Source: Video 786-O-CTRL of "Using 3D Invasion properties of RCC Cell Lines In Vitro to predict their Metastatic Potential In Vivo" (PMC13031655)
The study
The authors grow human RCC cell lines as spheroids, embed them in a hydrogel of rat collagen I (3 mg/ml) and fibronectin (10 µg/ml), film them, and compare their behaviour with that of the same lines in chick, zebrafish and mouse models.

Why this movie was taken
It is the control of a pair testing SB-431542, a TGFβ receptor inhibitor, on 786-O cells; the partner movie shows the inhibitor. Whether the control received vehicle is not stated. Spheroids were made by seeding 3000 cells coated with magnetic nanoparticles and culturing them for 3 days before embedding. Single panel, greyscale transmitted-light view with no fluorescent marker apparent; the round dark object in the first frame is the spheroid. The methods give a CELLCYTE X imager, 4X, hourly. The printed clock runs from 00:00 to 90:00, apparently hours:minutes, over 46 frames, so about 2 h per frame. Scale bar 100 µm.

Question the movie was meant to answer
What do the spheroid and its cells do in the gel over this period without the inhibitor, as a baseline for the treated spheroid?

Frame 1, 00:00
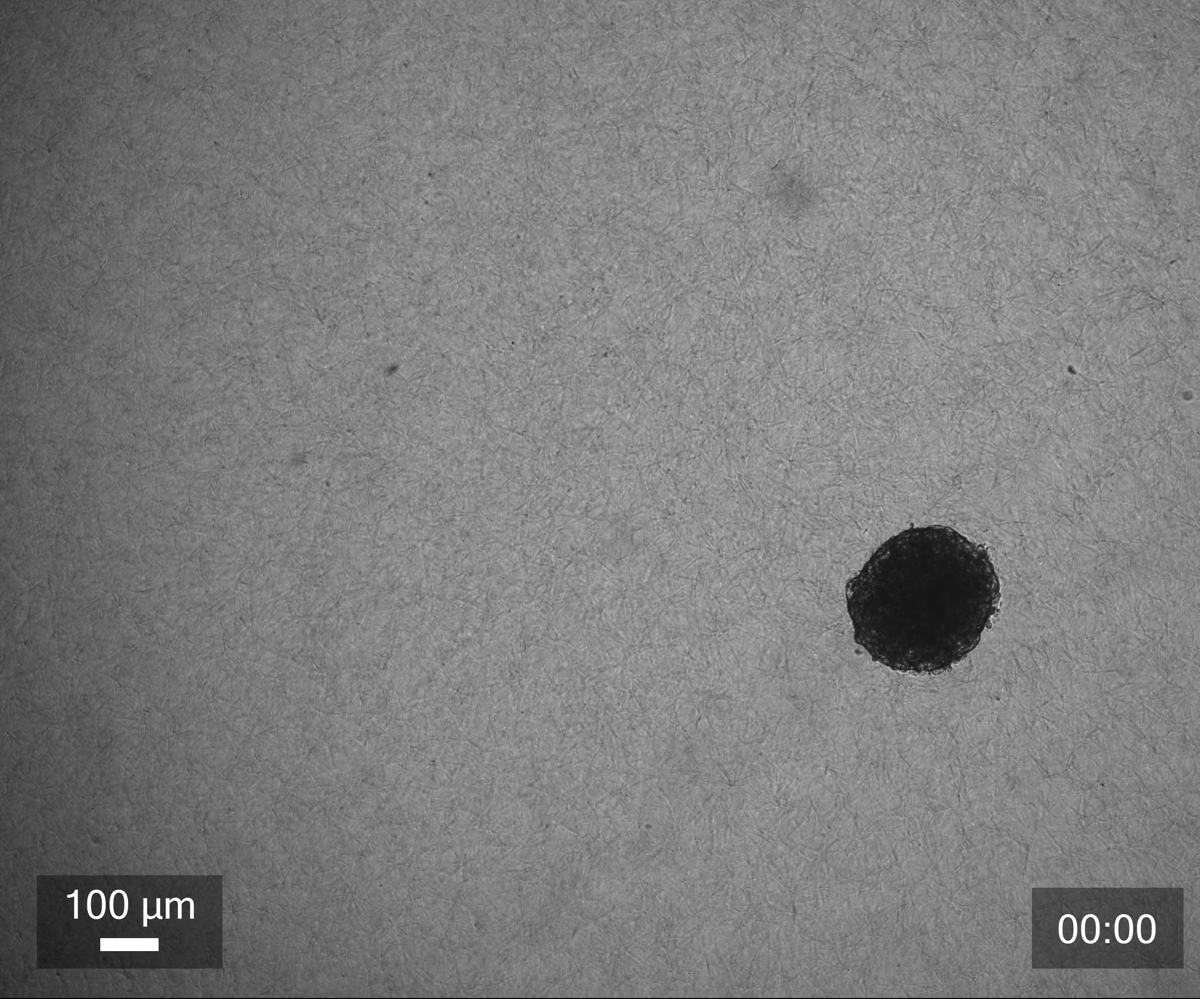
The 786-O cells, a VHL-deficient clear-cell renal carcinoma line, start as one compact spheroid held together by cell-cell adhesion and surrounded by collagen I and fibronectin, which they can grip through integrins. In such gels, carcinoma cells can stay cohesive and proliferate, or they can extend protrusions, pull on fibres with actomyosin, loosen the matrix with proteases and invade singly or as strands. TGFβ can favour the invasive options by weakening junctions and raising contractility and matrix remodelling. SB-431542 blocks the type I receptors ALK4, 5 and 7, so this untreated spheroid will show how far the cells go when any endogenous TGFβ/activin signalling is left intact.

At the start invasion has not begun. The spheroid is about 260 µm across and nearly round, its cells packed to a sharp border with no spikes or strands entering the gel. A few rounded cells or fragments cling to the rim, probably loosely attached. The core is opaque because of its thickness and density, perhaps with absorption by the nanoparticles, so the darkness says nothing about whether cells there are alive. The surrounding collagen has polymerised into a fine mesh without obvious radial alignment, so the cells have not yet visibly reorganised it by traction.

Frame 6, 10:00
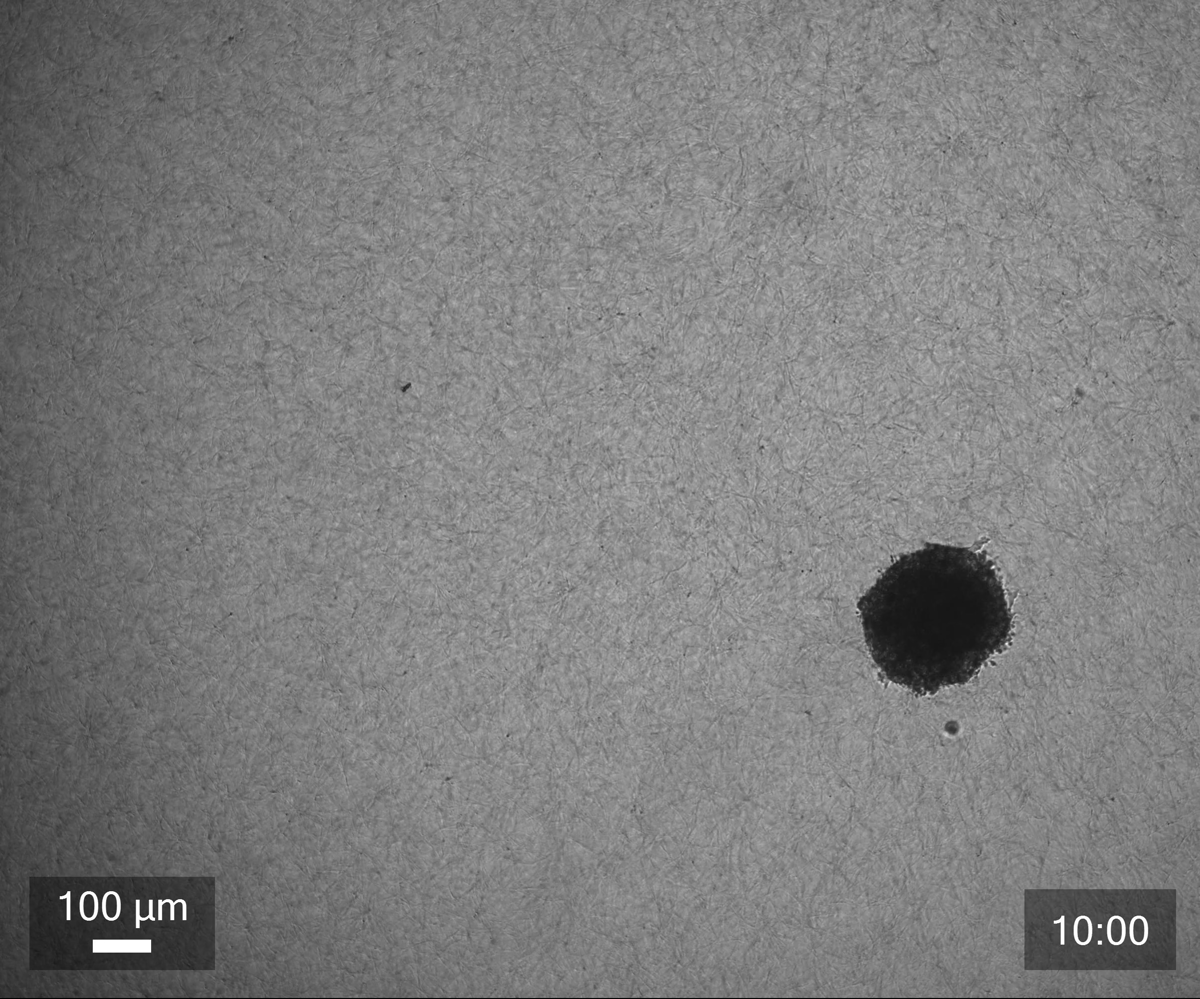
The outermost 786-O cells are beginning to engage the matrix while the spheroid body stays cohesive. The border is still fairly smooth for the first 4 h, then roughens from about 6 h. By 10 h it carries many short projections and small protruding cells, the longest reaching a few tens of micrometres. This lag fits the time cells need to form integrin adhesions and polarise their actin, though neither is visible here. The spheroid remains about 260 µm across, so neither net growth nor compaction is evident. It shifts along with specks in the gel, so it is not migrating as a whole.

A rounded body about 25–30 µm wide appears some 60 µm beyond the rim between 8 and 10 h. It may be a cell that detached, but its exit was not captured, and the focus changed in that interval, so it could be a cell or debris newly brought into view. The collagen still shows no clear radial alignment, so any traction is probably local and weak.

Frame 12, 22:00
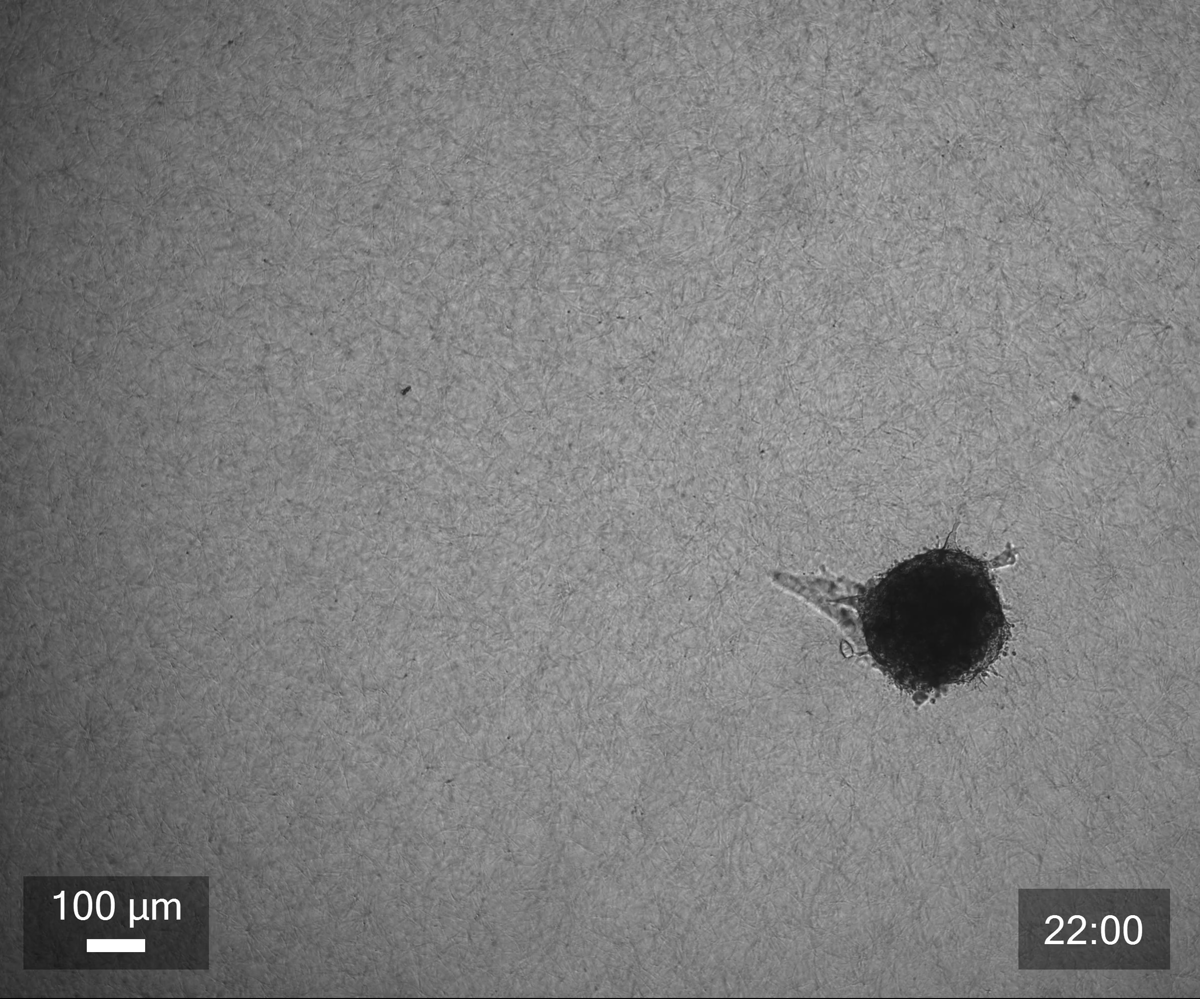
The 786-O cells move from testing the matrix to invading it, unevenly around the spheroid. From 12 h, slender projections, probably single spindle-shaped cells or their processes, reach about 50 µm into the gel. Some persist for hours and others retract. On one flank, short spikes give way by 18 h to a broad, translucent outgrowth. It reaches about 65 µm by 20 h, then about 155 µm by 22 h, tapering to a leading tip while still joined to the spheroid.

This looks like cohesive, multicellular outgrowth, though cell borders are not resolved. A gain of about 90 µm in 2 h is fast for tunnelling through dense collagen, so these cells may have found an easier path, such as a gel interface. Protrusion and traction suffice to explain it; TGFβ dependence is untested here.

The spheroid looks slightly more compact, at about 240 µm. The isolated body moves inward after 14 h and reaches the rim by 22 h, so it is not dispersing. It may be a cell moving back, or be pulled in through the matrix.

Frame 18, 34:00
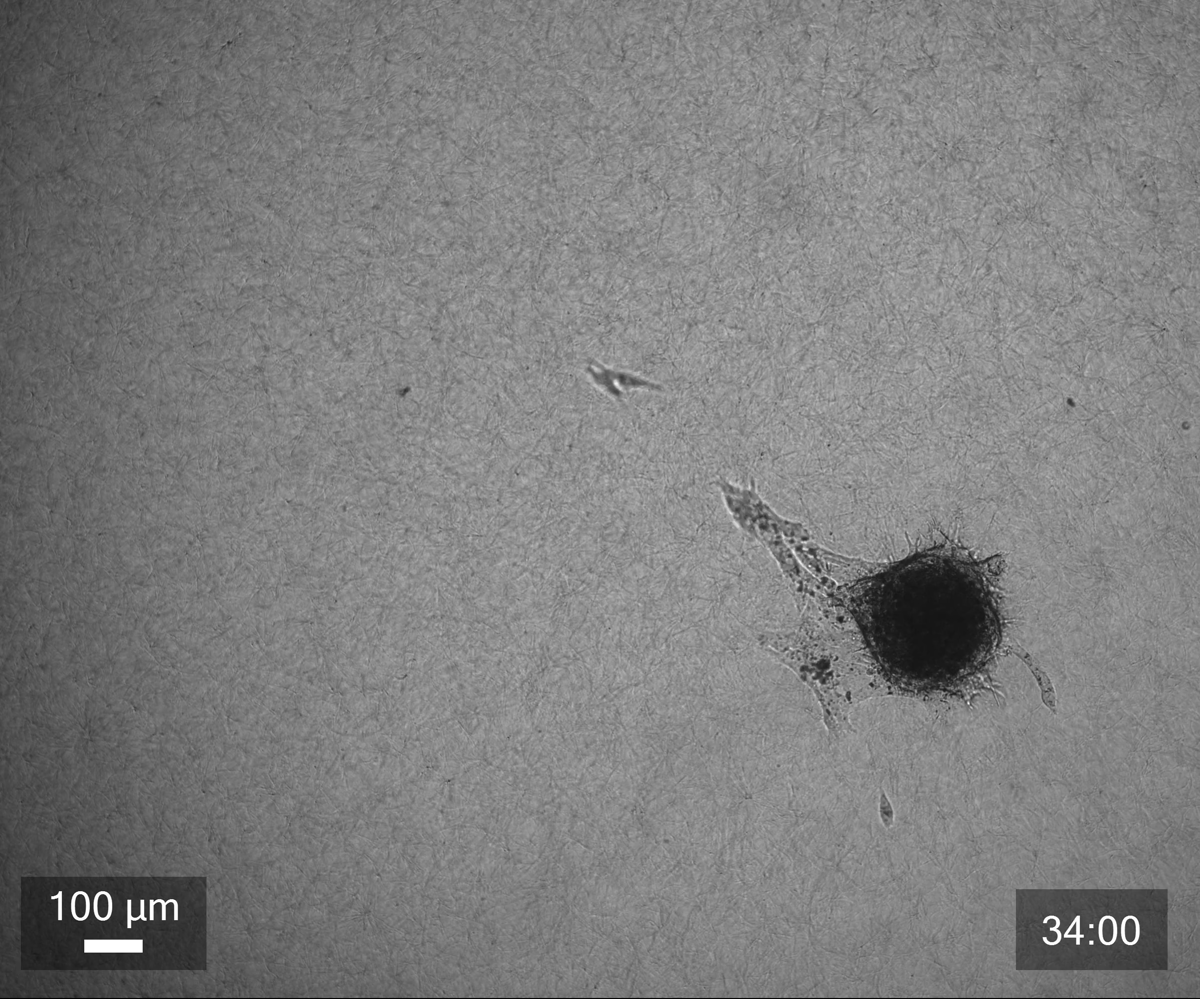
The 786-O spheroid now invades by two modes: strands that stay attached and single cells that leave. The strand tip reaches about 350 µm from the rim by 26 h. By 28 h an elongated cell lies separately ahead and the attached tip is back at about 250 µm, so the leader has probably broken away and the cohesive outgrowth has a front able to detach. At 30 h two elongated bodies lie there end to end, and they shorten and round up by 32 h; division or separation of overlapping cells would fit, but neither is proven. The attached strand widens and advances slowly to about 300 µm.

The rounded body that had come back to the rim puts out small projections there at 24 h, then moves away again, from about 50 µm beyond the rim at 26 h to about 220 µm at 34 h. It travels roughly 20 µm/h and becomes spindle-shaped, so it is a living, motile cell rather than debris. A third cell trails a thin process to the spheroid at 34 h. A second broad outgrowth carries dark granules, possibly nanoparticle aggregates or debris.

The outline of the spheroid stays near 235 µm while its opaque centre begins to narrow, from about 220 to 205 µm. Radial bristles thicken at its rim: fine protrusions, collagen bundled by traction, or both.

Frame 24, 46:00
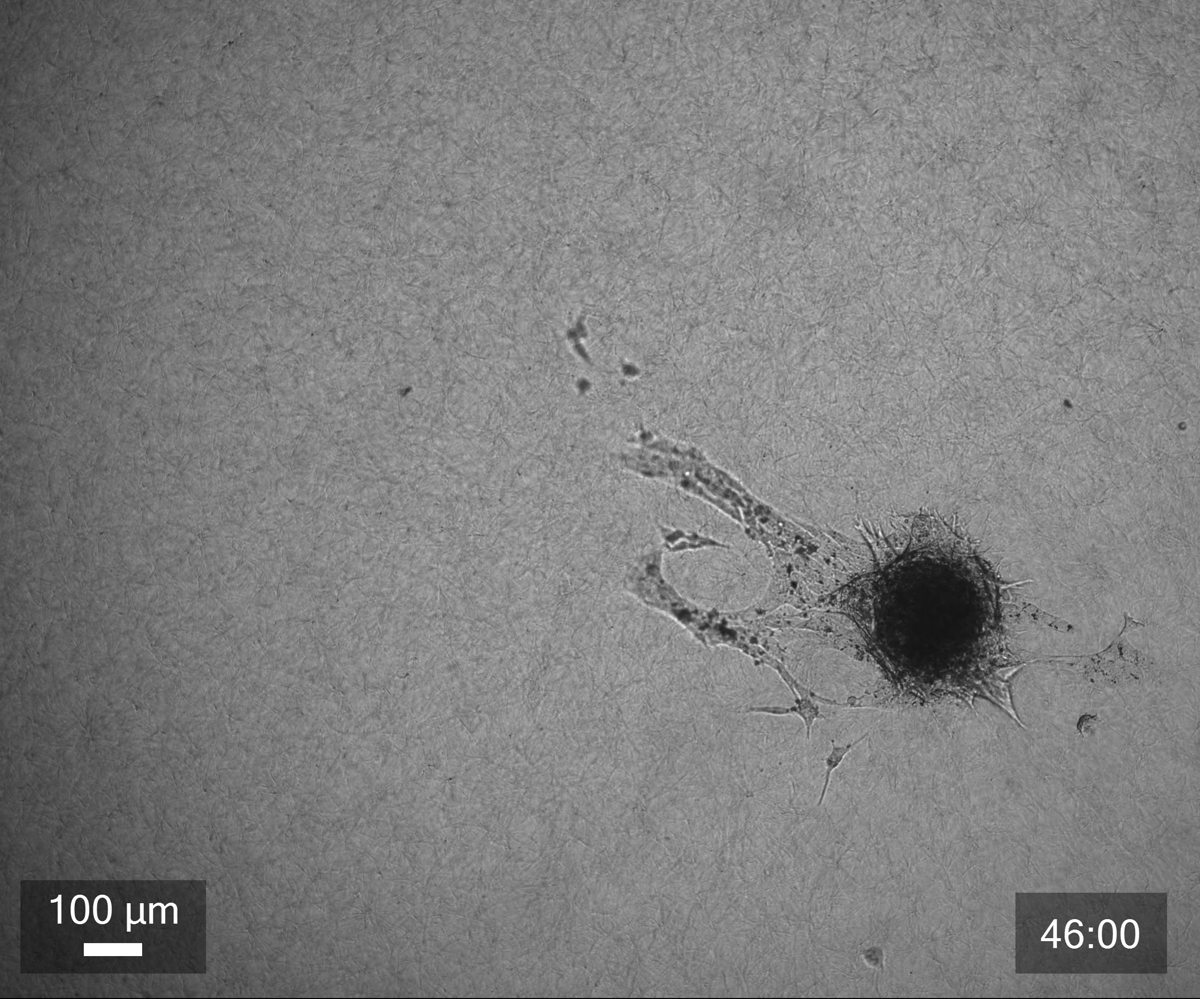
The 786-O cells now invade mainly as multicellular strands, and the spheroid feeds them. The first strand advances from about 290 to 470 µm beyond the rim. The second outgrowth elongates faster, from about 150 to 410 µm, roughly 20 µm/h. Between them a rounded gap with smooth concave edges persists, suggesting joined cells under actomyosin tension. Granules spread along both strands, probably nanoparticles carried by cells.

Cells keep leaving, and some come back. One separates from the second strand's tip as a rounded cluster by 40 h, but it has branched and touches that tip again by 44–46 h, so separation is not final. Another detaches by 38 h but stays nearby, extending long processes. The cell that had returned to the rim and left again holds about 20 µm/h, so its motility is persistent. The tethered cell loses its visible link and rounds up by 46 h, from division, retraction or death. The bodies ahead of the first strand number three at 36 h; division or separation of overlapping cells is likelier than fragmentation, since they elongate again.

The opaque core narrows to about 200 µm, from cell loss, compaction or both, while thicker spikes and a long branched process extend from the flank facing away from the strands.

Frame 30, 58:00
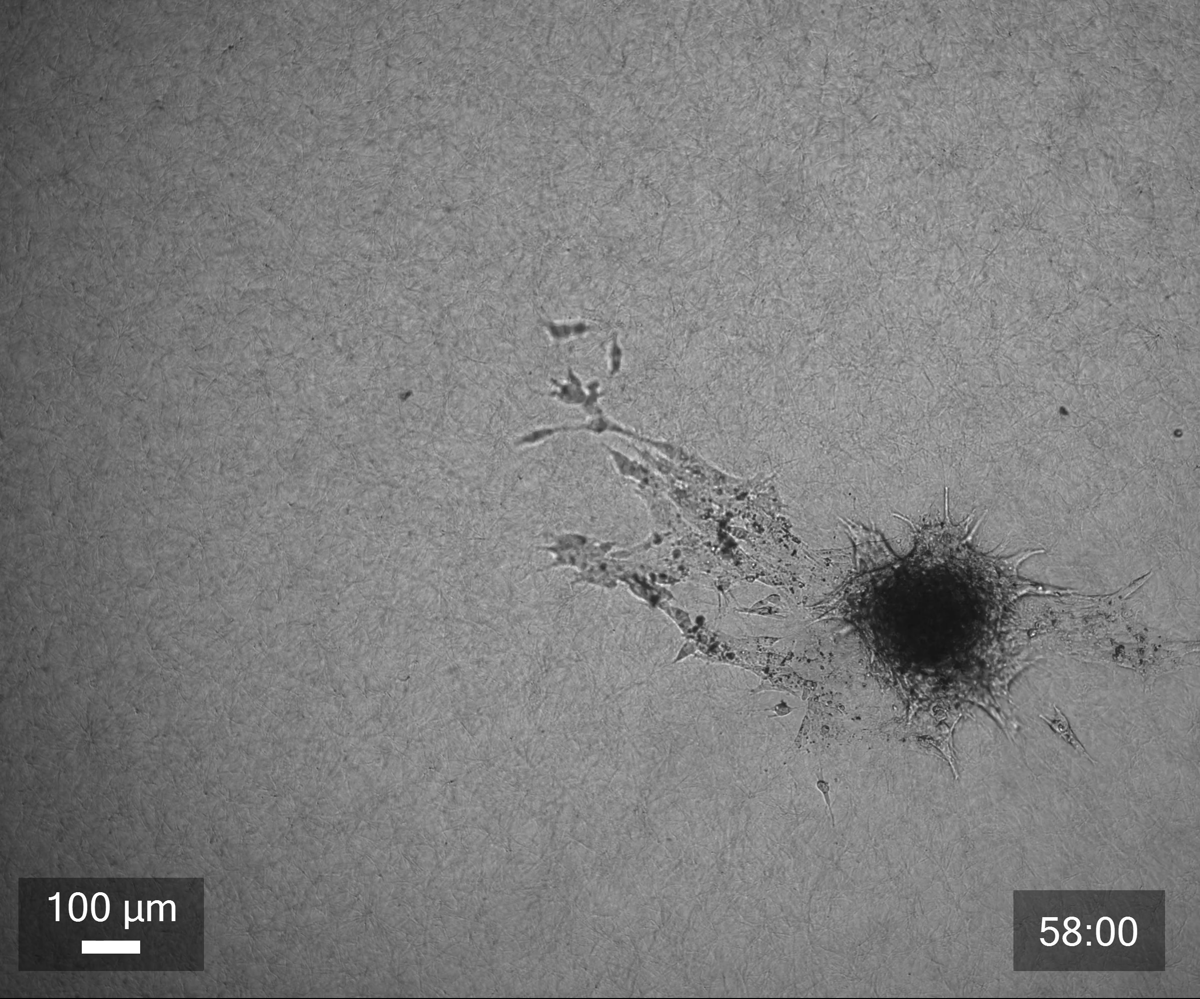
The 786-O cells turn their two main strands into one broad, loosely joined invading group. Cells spread across the rounded gap, which shrinks by 50 h and is lost by 52 h, so whatever tension held its edges gave way to migration or rearrangement. The second front advances from about 410 to 570 µm beyond the rim, most of it by 52 h, while the cell bridge to the spheroid thins. This suggests cells are moving out faster than the spheroid replaces them, and that invasion continues without a thick attachment.

Contacts at the first front look reversible: its tip appears to touch a spindle lying ahead at 54 h, has lost that contact by 56 h, and appears to touch another cluster by 58 h. The rounded, formerly tethered cell probably respreads from 48 h and becomes spindle-shaped, which argues against death. The cell that detached near the second strand by 38 h moves back toward the rim and becomes two bodies by 52 h, by division or separation of overlapping cells. One appears to rejoin the rim, while the other branches and heads back into the gel.

On the flank facing away from the strands, a granule-bearing outgrowth reaches the field edge by 48 h. The cell that left the rim at 26 h also leaves view. The opaque core narrows only slightly, to about 190 µm, but its rim spikes lengthen, so cells there remain active.

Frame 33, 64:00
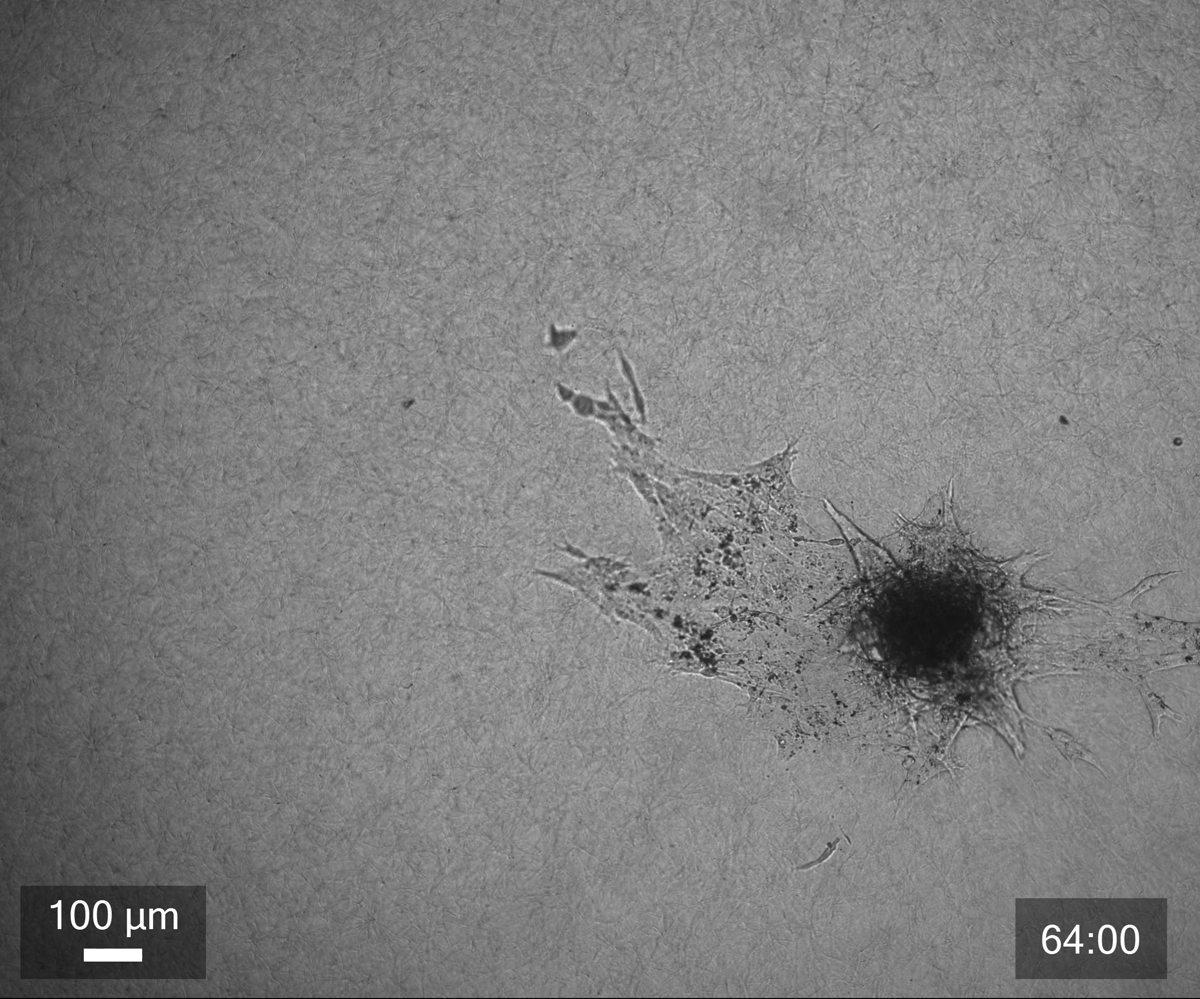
The 786-O cells shift from lengthening their invading group to widening and rearranging it. Both main fronts almost stall, the second staying about 550 µm from the rim, while granule-bearing cells occupy more of the area behind them and toward the spheroid. This weakens the earlier idea that cells were leaving faster than the spheroid replaced them. From 60 h a corner of the group extends a pointed protrusion into the gel, and the smooth concave edge beside it by 62 h suggests shared actomyosin tension.

The foremost cells remain dynamic without leading further: a side branch retracts by 60 h, one body shortens, and another elongates and comes to lie beside the strand, probably reforming contact. The formerly tethered cell stretches into a spindle about 200 µm long at 62 h, and by 64 h its rear process appears to reach the rim spikes again, confirming it is alive and suggesting that tethers can be rebuilt. A different lone cell, one of the two bodies separated by 52 h, branches at 62 h, turns and moves about 95 µm away from the spheroid.

Rim spikes thicken, one becoming especially prominent on the flank facing the group, and translucent gaps open nearby by 64 h, suggesting looser packing. The opposite outgrowth spreads too, with a branched cell or process appearing from 62 h.

